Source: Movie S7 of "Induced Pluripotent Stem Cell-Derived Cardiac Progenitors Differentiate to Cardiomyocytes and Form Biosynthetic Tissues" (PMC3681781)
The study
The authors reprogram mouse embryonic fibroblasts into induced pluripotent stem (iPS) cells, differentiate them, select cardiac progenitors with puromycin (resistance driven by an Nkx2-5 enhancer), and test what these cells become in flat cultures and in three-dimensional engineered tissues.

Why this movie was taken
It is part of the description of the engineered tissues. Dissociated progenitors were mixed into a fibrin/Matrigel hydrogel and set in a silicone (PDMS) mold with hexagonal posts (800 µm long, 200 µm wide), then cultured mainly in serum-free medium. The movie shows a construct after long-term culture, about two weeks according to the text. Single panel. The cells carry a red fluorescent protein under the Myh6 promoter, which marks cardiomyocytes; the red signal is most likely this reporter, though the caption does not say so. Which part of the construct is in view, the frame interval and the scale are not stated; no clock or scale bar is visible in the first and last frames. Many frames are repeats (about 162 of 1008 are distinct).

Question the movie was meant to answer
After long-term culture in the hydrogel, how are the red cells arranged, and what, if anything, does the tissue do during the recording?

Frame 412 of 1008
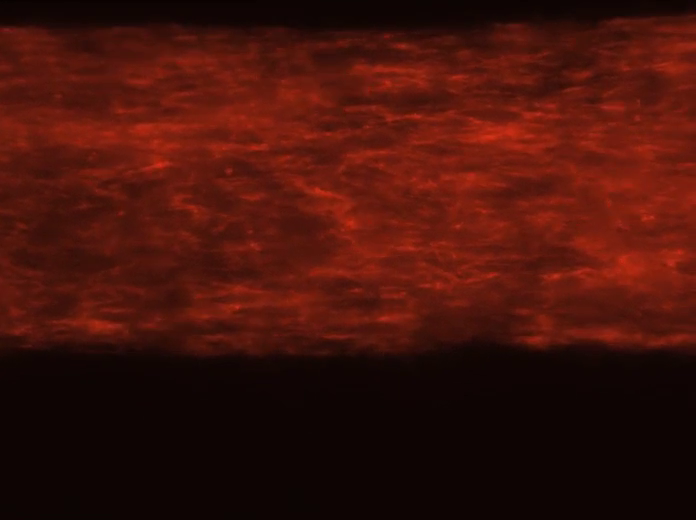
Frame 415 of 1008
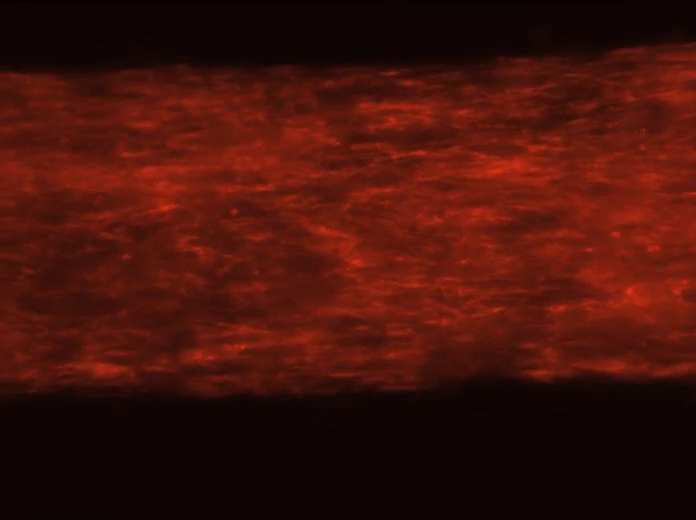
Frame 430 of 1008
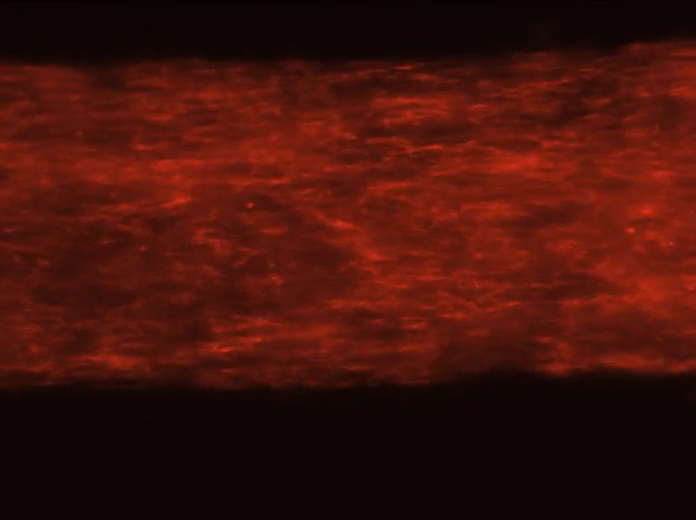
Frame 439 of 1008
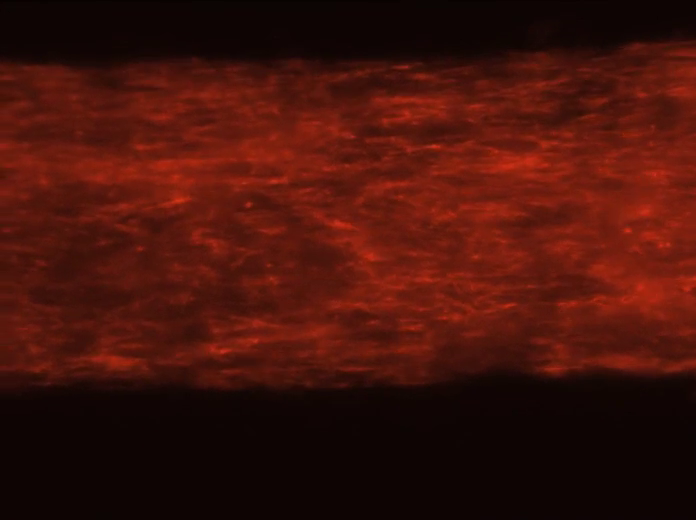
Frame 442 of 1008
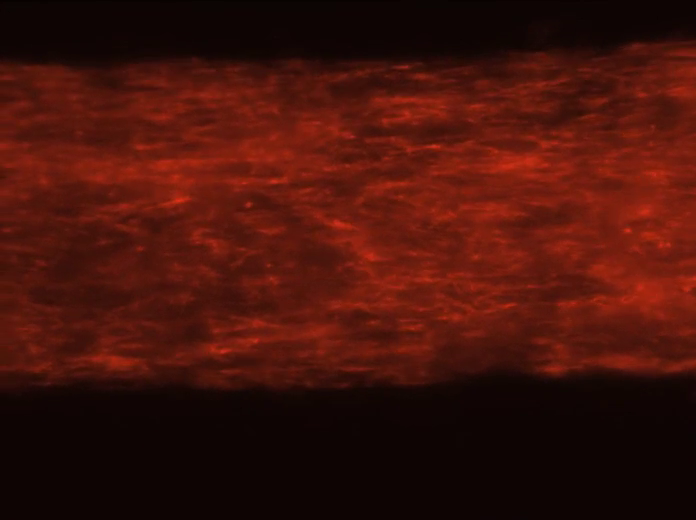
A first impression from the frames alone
Switch from frequent shortening to a long, mostly unshortened state with isolated twitches. The notes measure repeated shortening and lengthening up to about frame 340, often reversing at the next distinct image. The segment then stays near one long spacing, with brief shortenings near 377, 425 and 475-481. This could be a real change in excitability, such as burst-and-pause firing, intermittent conduction block into this segment, or a slowing pacemaker. It could also be stroboscopic: with one distinct image per about three frames, a beat near half the sampling rate looks like alternation, and a beat near the sampling rate looks like stillness. A small change in rate could then mimic a pause. The sideways sway continues meanwhile, so the whole tissue has not gone quiet.

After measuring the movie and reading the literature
Beating heart-tissue strip pauses, then beats again
In one recording, a strip of lab-grown mouse heart tissue beats regularly, falls nearly silent apart from six brief twitches, then beats again less regularly; a similar start-stop pattern is already described in rat engineered heart tissue.

What cannot be tested comes first: the movie states no capture interval, there is no electrical or calcium record, and there is only one recording of the two-week tissue. The claim is therefore one pause in one segment of one tissue, and its cause is unknown.

The movie shows an aligned band of red cardiomyocytes, unpaced as far as the paper says. I measured its shortening along its axis in 333 distinct images. For the first 337 frames it beats like a clock: 54 of 112 images are shortened, by up to about 2%, mostly alternating with relaxed ones. Between frames 338 and 541 only 6 of 65 images are shortened, all isolated, one at full strength. The first reader's observation is confirmed. But its frames ended at 486, and in the rest of the file beating returns, less regularly (about 49 of 156). It is a pause, not a lasting switch. The p-values (6e-8 and 3e-4) are approximate, because the boundaries were set after looking.

The main rival is a stroboscope effect. If the apparent rhythm is true, a twitch lasts about one image interval and cannot hide; simulated steady beating never reproduced the pause. A rhythm more than three times faster, landing almost exactly on the image rate, can look still in up to 72% of runs, but gives the isolated twitches in under 1%. It would be hard to fit with this tissue's action potentials at an assumed real-time playback of 30 frames per second. A frozen file is excluded because the strip keeps swaying; what drives the sway is unknown.

Support from the other movies is thin. The flat monolayer S2 has one long gap in 24 intervals, though I could not prove its images are new. The usable 3D movies, S3 and S5, show none; S4 and S6 seem to stall in playback.

Dropped conduction is possible: in the recovery, three-image gaps outnumber two-image gaps 13 to 3, a faint dip marks the missing slot, and some twitches occupy only the right half. Against it, the dip is not significant in the left half alone, the tests were post hoc, and relaxed images in the pause carry no beat rhythm.

The passages and Figures 4, 6, 7 and 8 that I read do not report spontaneous beat timing in the tissues. The behaviour is known: undrugged rat engineered tissues beat in 8-10 s bursts at 4.4-4.6 Hz separated by 30-40 s of silence, and rat monolayers pause. What is left as new is one example in mouse iPS-derived tissue, of modest interest.

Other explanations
1. Aliasing of steady beating (about 0.15). At 0.44 cycles/image: 0 in 300 trials at every rate tried. At 0.56: at most 0.01. At 1.44 or 1.56: 6 or fewer contracted images with P 0.68-0.72 if the rate lands almost exactly on 1.0 without jitter, but 5-6 isolated single-image twitches with P under 0.01. A rate landing at 1.0 plus real ectopic beats was not simulated and stays possible. At an assumed 10 images/s the 1.44 alias is over 14 beats/s, hard to fit with APD80 about 61 ms (Fig 6).
2. Conduction block into a still-driven segment (about 0.2, a subtype of the real pause). For: late relaxed gaps of 3 images (13) outnumber gaps of 2 (3), p = 0.02; mid-gap dip of 0.27 +/- 0.07%, p = 0.008 whole field; right-only twitches. Against: post hoc; over the five regions tested the whole-field result is about 0.04 after Bonferroni, and the left half alone is not significant (p = 0.08; right p = 0.04); active phase has gaps of 2 (8) over 3 (1); no beat-period signal among relaxed quiet images (lag 1 -0.07, lag 2 -0.18).
3. Frozen file: rejected for S7; plausible for S4 and S6.
4. Focus or field change hiding strain: rejected; match about 0.95-0.97, residual lower when quiet.
5. Light or temperature effects: untestable.

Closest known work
Nearest: PMC4160570 (opened by keyword): rat engineered heart tissue, undrugged with epinephrine, 'typical' pattern of 8-10 s bursts at 4.4-4.6 Hz and 30-40 s inactivity (its supplementary trace was not seen). Same: unpaced engineered strip, burst then silence. Left as new here: mouse iPS progenitor-derived tissue, isolated twitches in the pause, irregular recovery; one recording.
PMC4452796 (opened): neonatal rat monolayers; at least one pause over 3 s in 5-24% of samples. Same: spontaneous pauses. Differs: 2D. Cites Bub et al. 1998, bursting calcium rotors (not opened).
PMC3197640 (opened): human engineered tissue beats regularly at baseline; irregular with proarrhythmic drugs. Differs: no baseline pauses.
PMC6773847, PMC6042741 (opened): searched terms gave no matching passage.

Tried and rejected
Looped movie: no repeat in the self-distance matrix. Frozen S7 file: no. Missed images: gaps near 343-349, 363-369 and 453-459 checked; the last two hold small real changes, so interval counts may be off by one. Lasting switch: no, beating returns at about 540. Clock test of quiet twitches (8, 15, 16, 2, 18 images by rank): too few and coarse. Sway as a sign of remote beating: strip rotates with sway in the quiet phase (R2 0.89) but weakly in the others (0.09, 0.21), so the source stays unknown. Alias fit at 0.26 cycles/image: discarded, it is a real rate fall. S2 new-image test: inconclusive.

